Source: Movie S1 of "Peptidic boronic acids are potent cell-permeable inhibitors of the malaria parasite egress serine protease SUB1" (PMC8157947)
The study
The authors design peptidic boronic acids against SUB1, a serine protease of Plasmodium falciparum, and test what they do to the enzyme and to blood-stage parasites grown in human red blood cells. Schizonts are mature parasites containing daughter merozoites, enclosed by a parasitophorous vacuole membrane (PVM) inside the red cell. Egress is the exit of merozoites from the host cell.

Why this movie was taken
It is the comparison condition for a drug-washout experiment. Purified schizonts were treated for about 2 h with C2 (1 µM), a reversible inhibitor of the parasite kinase PKG, then washed twice, put in fresh warm medium without C2 and filmed immediately. No boronic acid was used here. The parasites (B11-EXP2-mNeonGreen line) express the PVM protein EXP2 fused to mNeonGreen (green), overlaid on DIC (grey). Single panel; printed clock 00:00 to 30:00 (min:s). The legend gives 5 s intervals; the methods give 10 s for DIC and 2 min for fluorescence. Scale bar 10 µm.

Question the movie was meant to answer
What happens to the schizonts and their PVM signal during the 30 min after C2 is removed, and when does any change occur?

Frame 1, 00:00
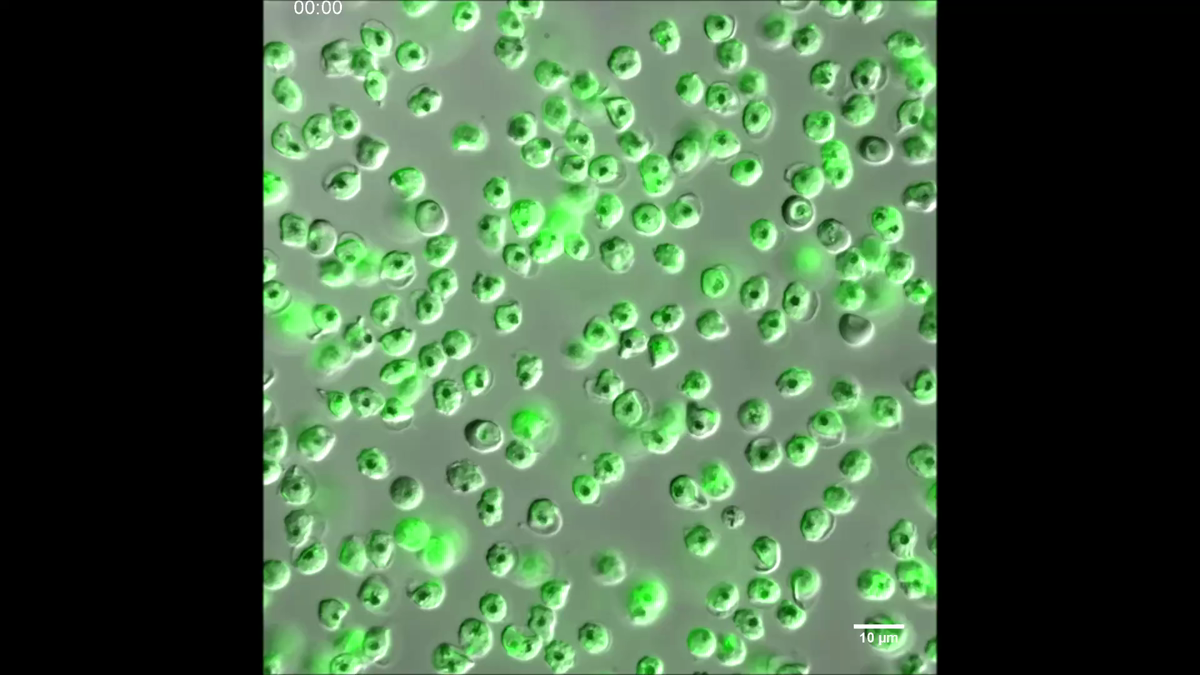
Each schizont here is a nest of membranes: daughter merozoites packed around a residual body, enclosed by the PVM, inside what remains of the host red cell. EXP2, a pore-forming protein of the PVM, carries mNeonGreen, so the signal reports where that membrane is and whether it still surrounds the parasite. From other work, rising cGMP activates PKG, which makes the parasite discharge SUB1 from its exonemes into the vacuole. SUB1 then cleaves substrates including SERA6 and MSP1; the PVM breaks first, the red cell membrane follows, and the merozoites disperse. C2 blocks this at PKG, so schizonts mature but wait with SUB1 undischarged. Washing it out should release many waiting cells nearly together, and the movie tests how soon and how synchronously.

At 00:00 the population is still held before egress. Nearly every cell keeps EXP2 signal over a compact body with a single dark haemozoin clump, the crystallised waste of haemoglobin digestion, and I see no clear merozoite clusters free in the medium. Many schizonts are angular, and some sit against a crescent of remaining host cell. In this widefield view, the PVM mostly reads as a diffuse glow rather than a rim. A few weakly labelled cells are probably uninfected or younger, and might not respond.

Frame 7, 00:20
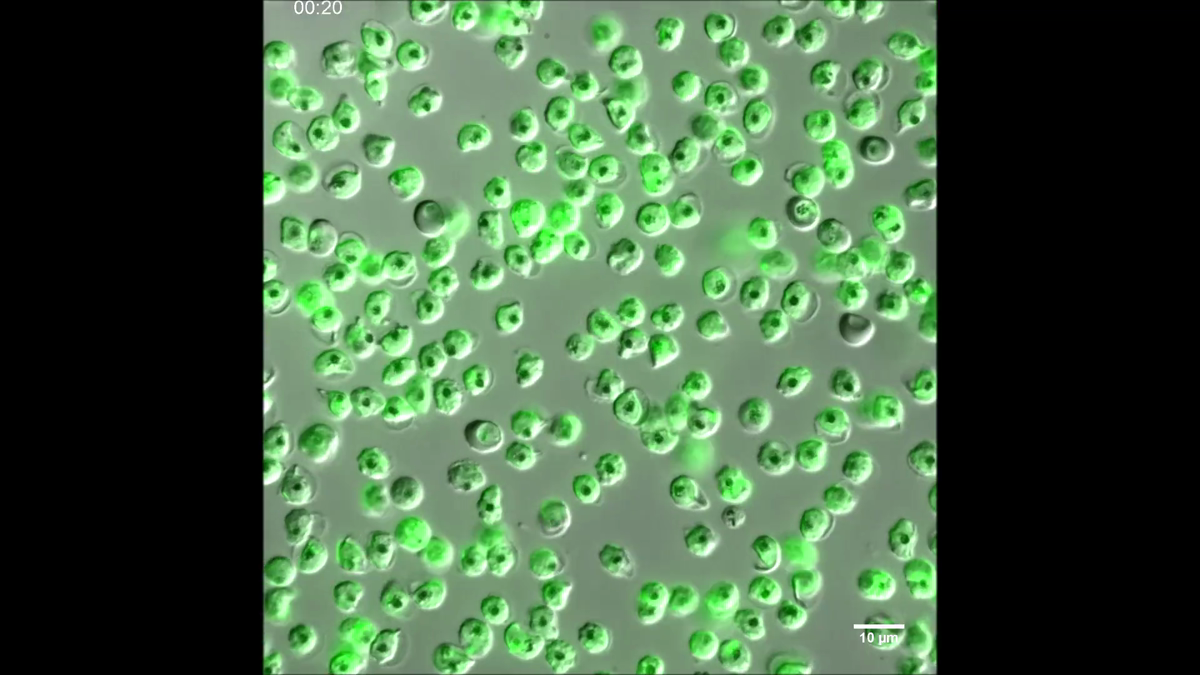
The schizonts are still held before egress 20 s after filming began: settled cells keep their EXP2 signal, their angular outlines and their single haemozoin clump, and I see no merozoites dispersing. What changes is that suspended schizonts sink onto the layer. Blurred bright patches sharpen into individual cells with haemozoin, so their fading haze is loss of out-of-focus light rather than PVM breakdown. EXP2 signal moves with these sinking cells, so fluorescence is being updated within this interval, and a PVM loss should be datable more finely than 2 min.

A quiet start fits the chain that must run first. C2 has to leave PKG, and the reactivated kinase must then trigger calcium release and exoneme discharge before SUB1 can process its vacuolar substrates. In other work, this takes minutes. Early steps may already be under way, but neither DIC nor EXP2 reports them. The lack of general rounding suggests that few cells, if any, have reached the visible pre-rupture stage.

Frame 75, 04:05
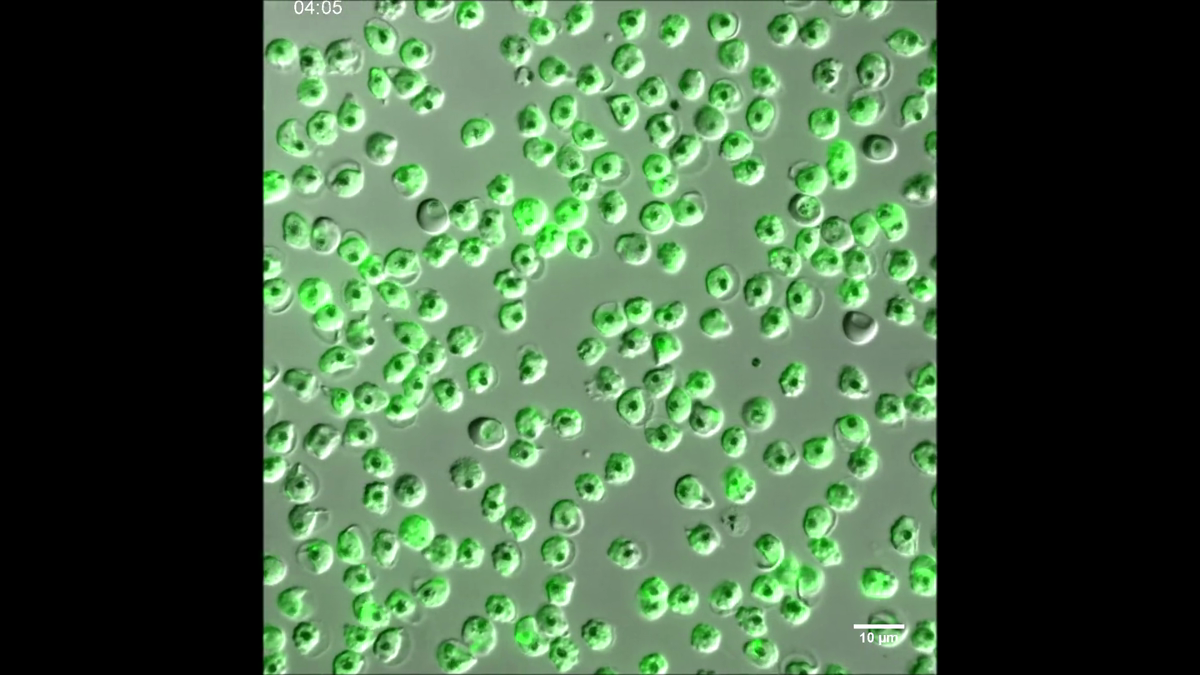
The schizonts are still held before egress four minutes into filming. Nearly all keep EXP2 signal over a compact body with one haemozoin clump, so there is no population-wide sign of PVM breakdown. The remaining suspended cells have settled as intact, labelled schizonts, supporting the earlier reading that their haze was out-of-focus light.

Two small, dark, free bodies have also settled between the cells, by about 01:35 and 02:10. They are probably haemozoin-containing residual bodies from parasites that ruptured earlier, perhaps during washing, since no neighbouring schizont visibly empties as they arrive. A few schizonts look somewhat rounder, with a clearer surrounding envelope, but settling and focus could explain that.

This delay probably covers C2 leaving PKG, calcium release, SUB1 discharge and the first substrate cleavages, all silent in these channels. Because EXP2 reports membrane location rather than proteolysis, retained signal does not mean SUB1 is still inactive.

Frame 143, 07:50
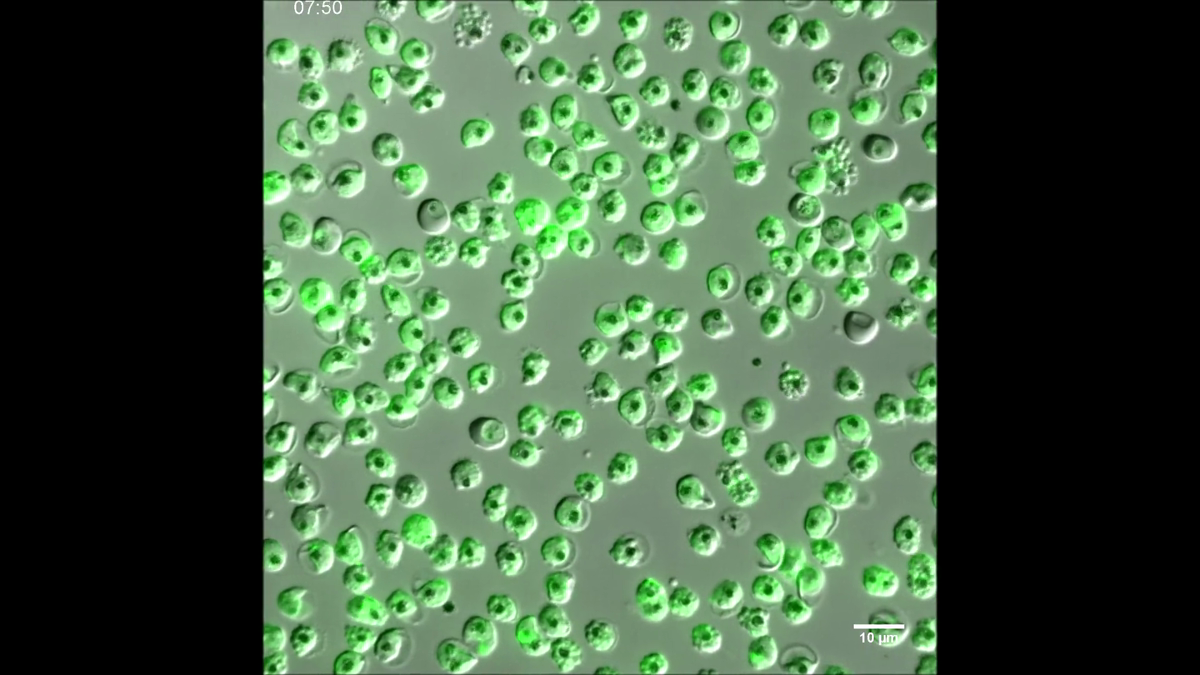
The first schizonts lose their PVM and egress in this interval, so the block is lifting. In the earliest, at the edge of the field, EXP2 signal falls by about 60% between 05:25 and 05:50 as merozoites become distinct, yet they stay gathered inside a smooth outline until about 06:25, when they burst apart. A bright, two-lobed schizont, perhaps doubly infected, repeats the sequence: it is granular and dimmer by 07:00 and disperses at about 07:30. By 07:50 roughly ten schizonts have changed, most of them still gathered rosettes, while the rest hold their EXP2 signal and compact shape.

EXP2 falling first fits the PVM breaking up while the red cell membrane, unlabelled here, still confines the merozoites. The fluorescence changes from one 5 s image to the next, so this order is not a lag between channels. In other work after PKG-inhibitor washout, PVM rupture came about 7 min before egress (PMC13183284); here the gap is under a minute in these two cells.

One angular, weakly labelled schizont also rounds up between about 04:40 and 05:50, as expected if its vacuole is rounding before rupture (PMC11731718). The scattered early responders probably reflect differences in maturity or in how soon PKG recovers. SUB1 has presumably been discharged, though nothing here reports it directly.

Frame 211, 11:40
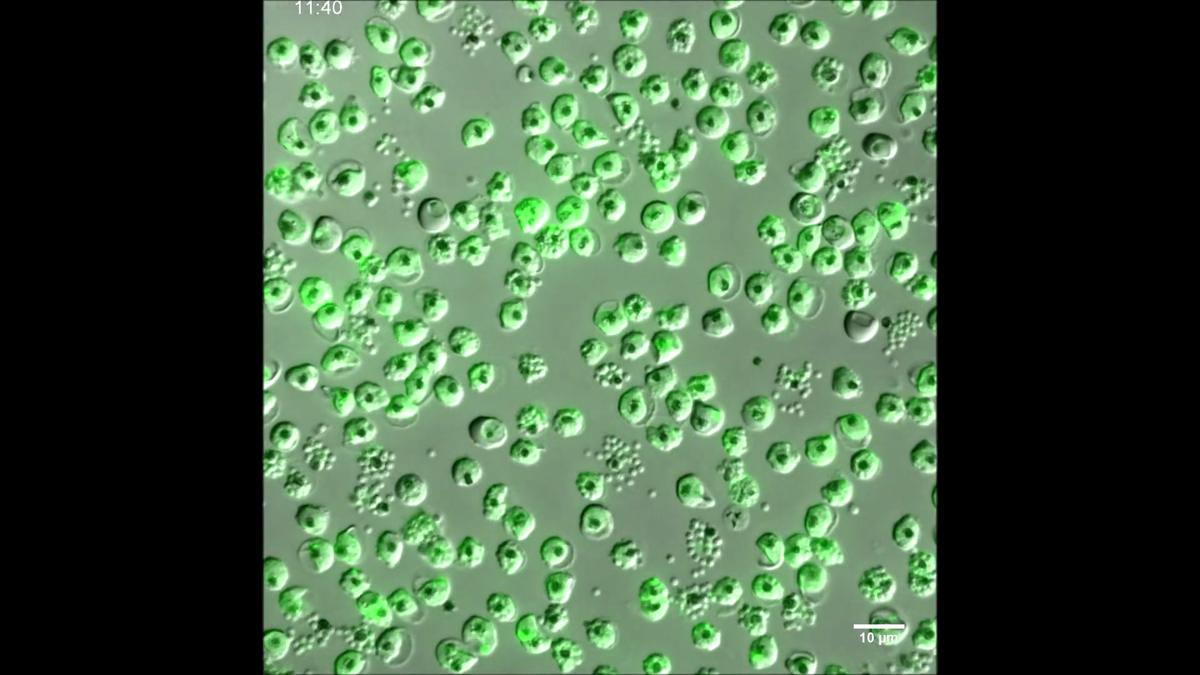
Egress now spreads through the population as a staggered stream rather than one burst: opened or loosening merozoite clusters rise from roughly ten to thirty or forty, while most schizonts still keep EXP2 signal and a compact body. Schizonts within a few micrometres of each other differ by minutes, so timing probably depends on each parasite's own maturity and signalling, more than on uneven C2 removal.

The course within a cell is clearer. In one schizont EXP2 drops by a third in about 10 s near 08:40 as merozoites become distinct, then drops again at 09:05 when they disperse. One of two neighbours becomes a rosette by 09:05 but spreads only at about 11:00. This two-step loss fits PVM breakdown followed, seconds to minutes later, by red cell rupture, although the host membrane is not labelled. A weakly labelled cell that had rounded up instead bursts within about 5 s at 08:10.

Not every opening schizont finishes. A bright cell loses about a third of its EXP2 signal and turns into a rosette between 08:45 and 09:10, yet its merozoites are still packed together at 11:40; a smooth, round, bright cell behaves similarly. The host membrane may still hold them, or the merozoites may adhere to each other.

Haemozoin often remains among the released merozoites, presumably in the residual body. Scattered single merozoites now lie free; I see no invasion.

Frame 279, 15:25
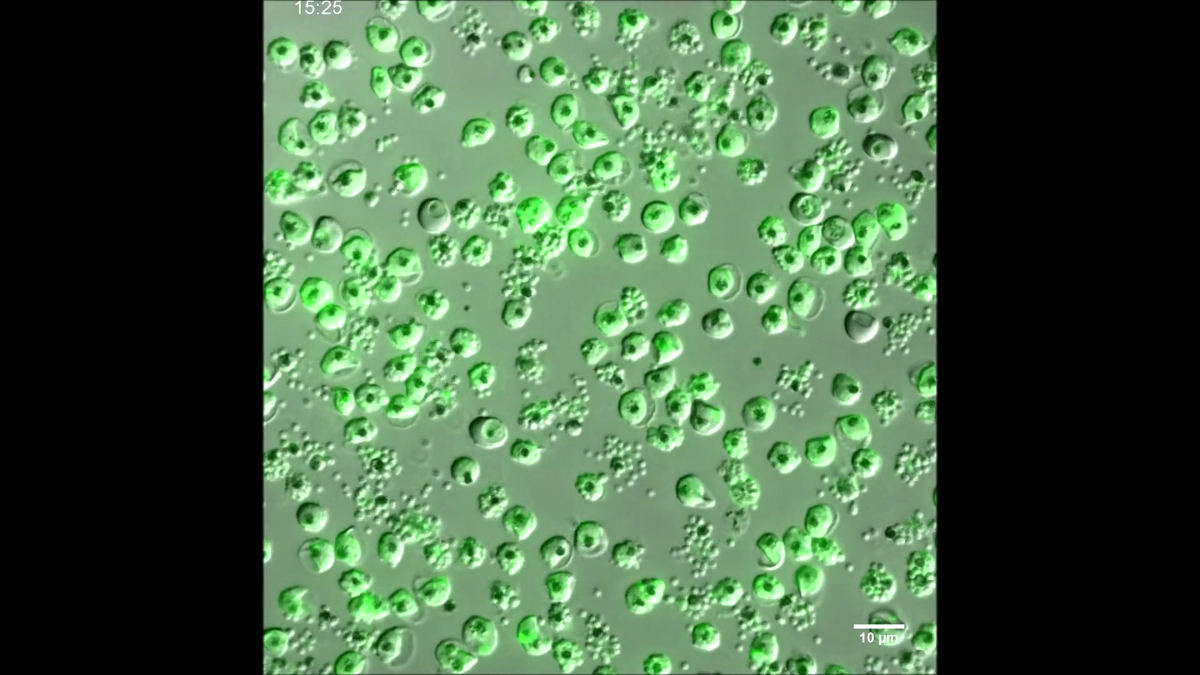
Egress now runs at its fastest so far: opened clusters roughly double, though about half of the labelled schizonts stay compact. PKG signalling has thus recovered in many parasites, at different times.

The final step is abrupt. A round, granular, weakly labelled schizont keeps a smooth outline until 12:35, then its merozoites lie scattered 5 to 10 s later. It looks like merozoites freed from the PVM but still held by the red cell membrane, but its EXP2 was already weak when filming began, so no PVM loss can be dated in it. A nearby compact schizont opens in the same seconds, whereas a two-lobed cell becomes a rosette by 13:30 and remains one at 15:25. Host-membrane rupture or merozoite separation therefore probably sets a variable delay.

The cell-free medium also begins to brighten in the EXP2 channel, by roughly a quarter to a third since about 10 min, evenly across the field. This fits labelled PVM fragments dispersing from opened cells. One opened cluster nevertheless keeps bright EXP2 among its merozoites throughout, so some PVM remnants probably stay attached.

Several smooth, weakly labelled cells have still not responded and may be uninfected or immature, although the granular one above shows that a weak label does not rule out egress.

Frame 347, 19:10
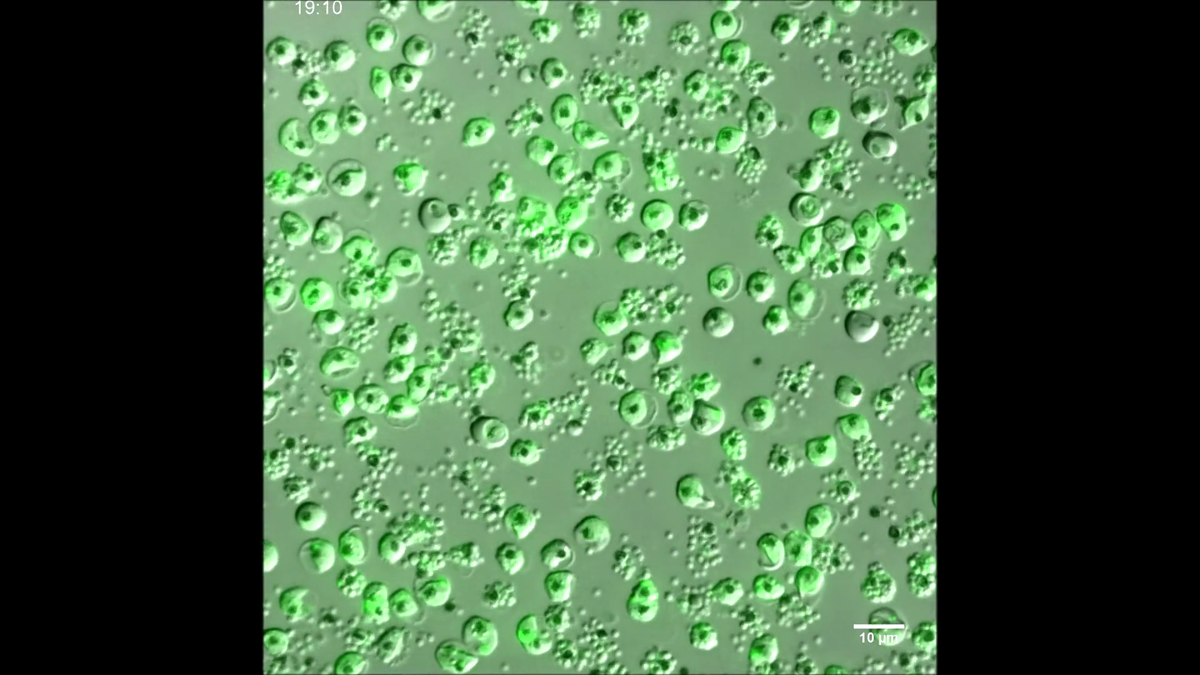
Egress continues steadily, with no final burst: about twenty more schizonts open or disperse, while many labelled neighbours stay compact with one haemozoin clump. A schizont is compact at 16:00, lobed by 16:40, a granular rosette with less EXP2 by 17:20, and a spread cluster by 17:55. Its touching neighbour remains closed at 19:10, which again points to timing set by each parasite rather than by local C2.

The last step still varies. One compact schizont goes from closed to dispersed between 18:35 and 19:10. One rosette holds together until 16:40 and has spread by 17:20, yet another nearby stays gathered throughout. The host membrane or its cytoskeleton may still confine that one, or its merozoites may have stayed attached to each other.

A very bright cell turns granular by 16:00 and loses some EXP2, but labelled patches remain at 19:10, supporting locally retained PVM remnants. I see no convincing invasion.

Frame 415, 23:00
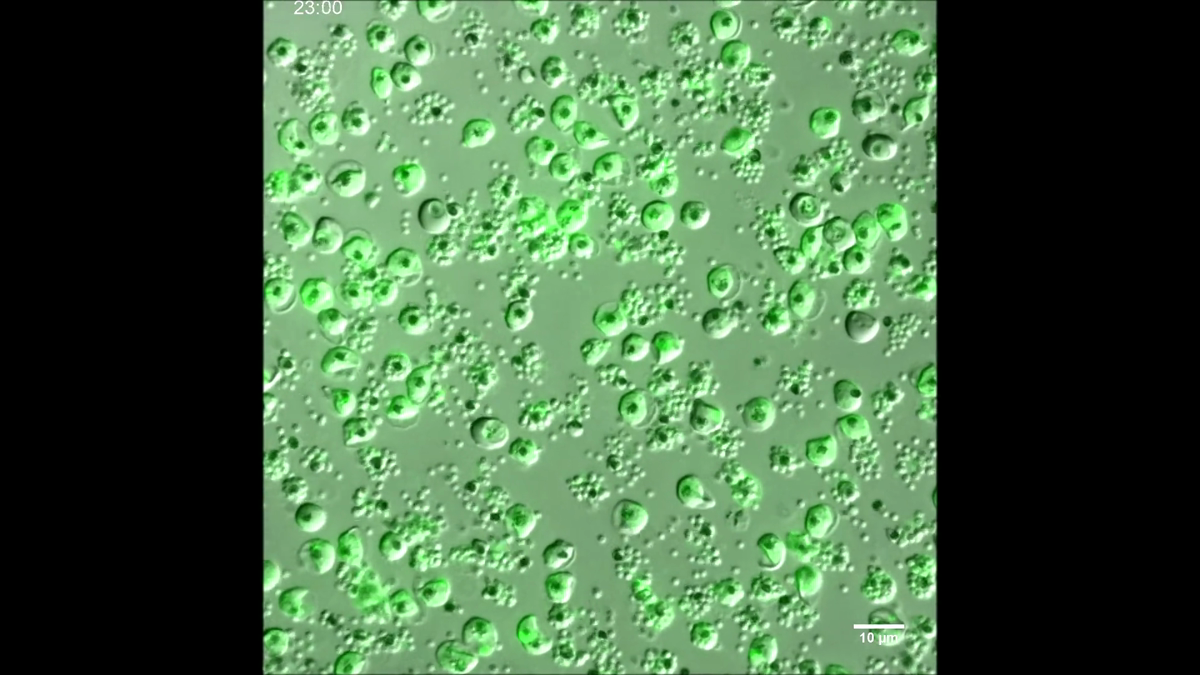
Egress continues as a staggered stream, with roughly twenty more schizonts opening, so parasites are still committing more than 20 minutes after washout. Many labelled schizonts remain compact, perhaps less mature or slower to reach the PKG threshold.

The EXP2 label now separates two outcomes. One schizont is compact at 20:30, granular by 21:05 and spreading with little EXP2 by 21:40, as if its PVM broke up before the merozoites separated. The bright two-lobed cell instead becomes granular by 19:50 and releases merozoites by 20:30, yet bright patches remain at 23:00. A third schizont is compact until 22:45 and has burst by 22:55 with label still among its scattered merozoites. Because fluorescence and DIC change together every 5 s, these patches are label that really stays in place, most simply PVM remnants attached to merozoites or the residual body. The medium between cells keeps brightening in the EXP2 channel, as if other fragments drift away.

Small dark bodies now touch a smooth, weakly labelled cell with a less regular outline. They could be merozoites or released haemozoin; I cannot call this invasion.

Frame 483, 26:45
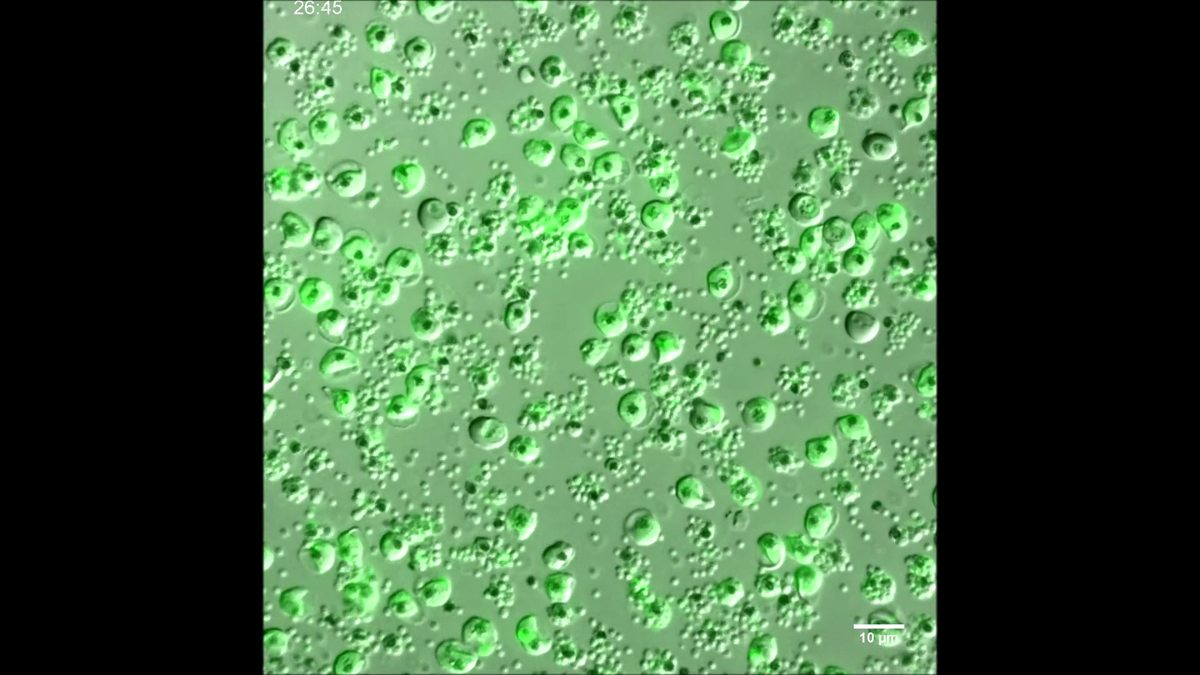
Egress continues but appears to slow: roughly a dozen more schizonts open, against about twenty in the last interval, while many labelled cells stay compact. The most responsive parasites have probably already gone, leaving those less mature or still below the PKG threshold.

Committed cells are as fast as before. One labelled schizont is compact at 23:00, granular at 23:35 and dispersed with little EXP2 by 24:15, while another is closed at 23:35 and scattered by 24:15. Others stay closed beyond 24:55 and have released merozoites by 26:45.

Several weakly labelled, smooth cells also open into merozoites, between about 23:30 and 26:00, so a weak EXP2 signal does not by itself mark a cell as uninfected or immature. Some schizonts may express less of the fusion protein or have lost PVM label beforehand. Other weakly labelled cells remain unchanged.

Bright EXP2 patches persist in some old clusters, consistent with lingering PVM remnants. A few rosettes that formed before 10 min are still tightly gathered, so PVM breakdown does not guarantee release. I still see no convincing invasion.

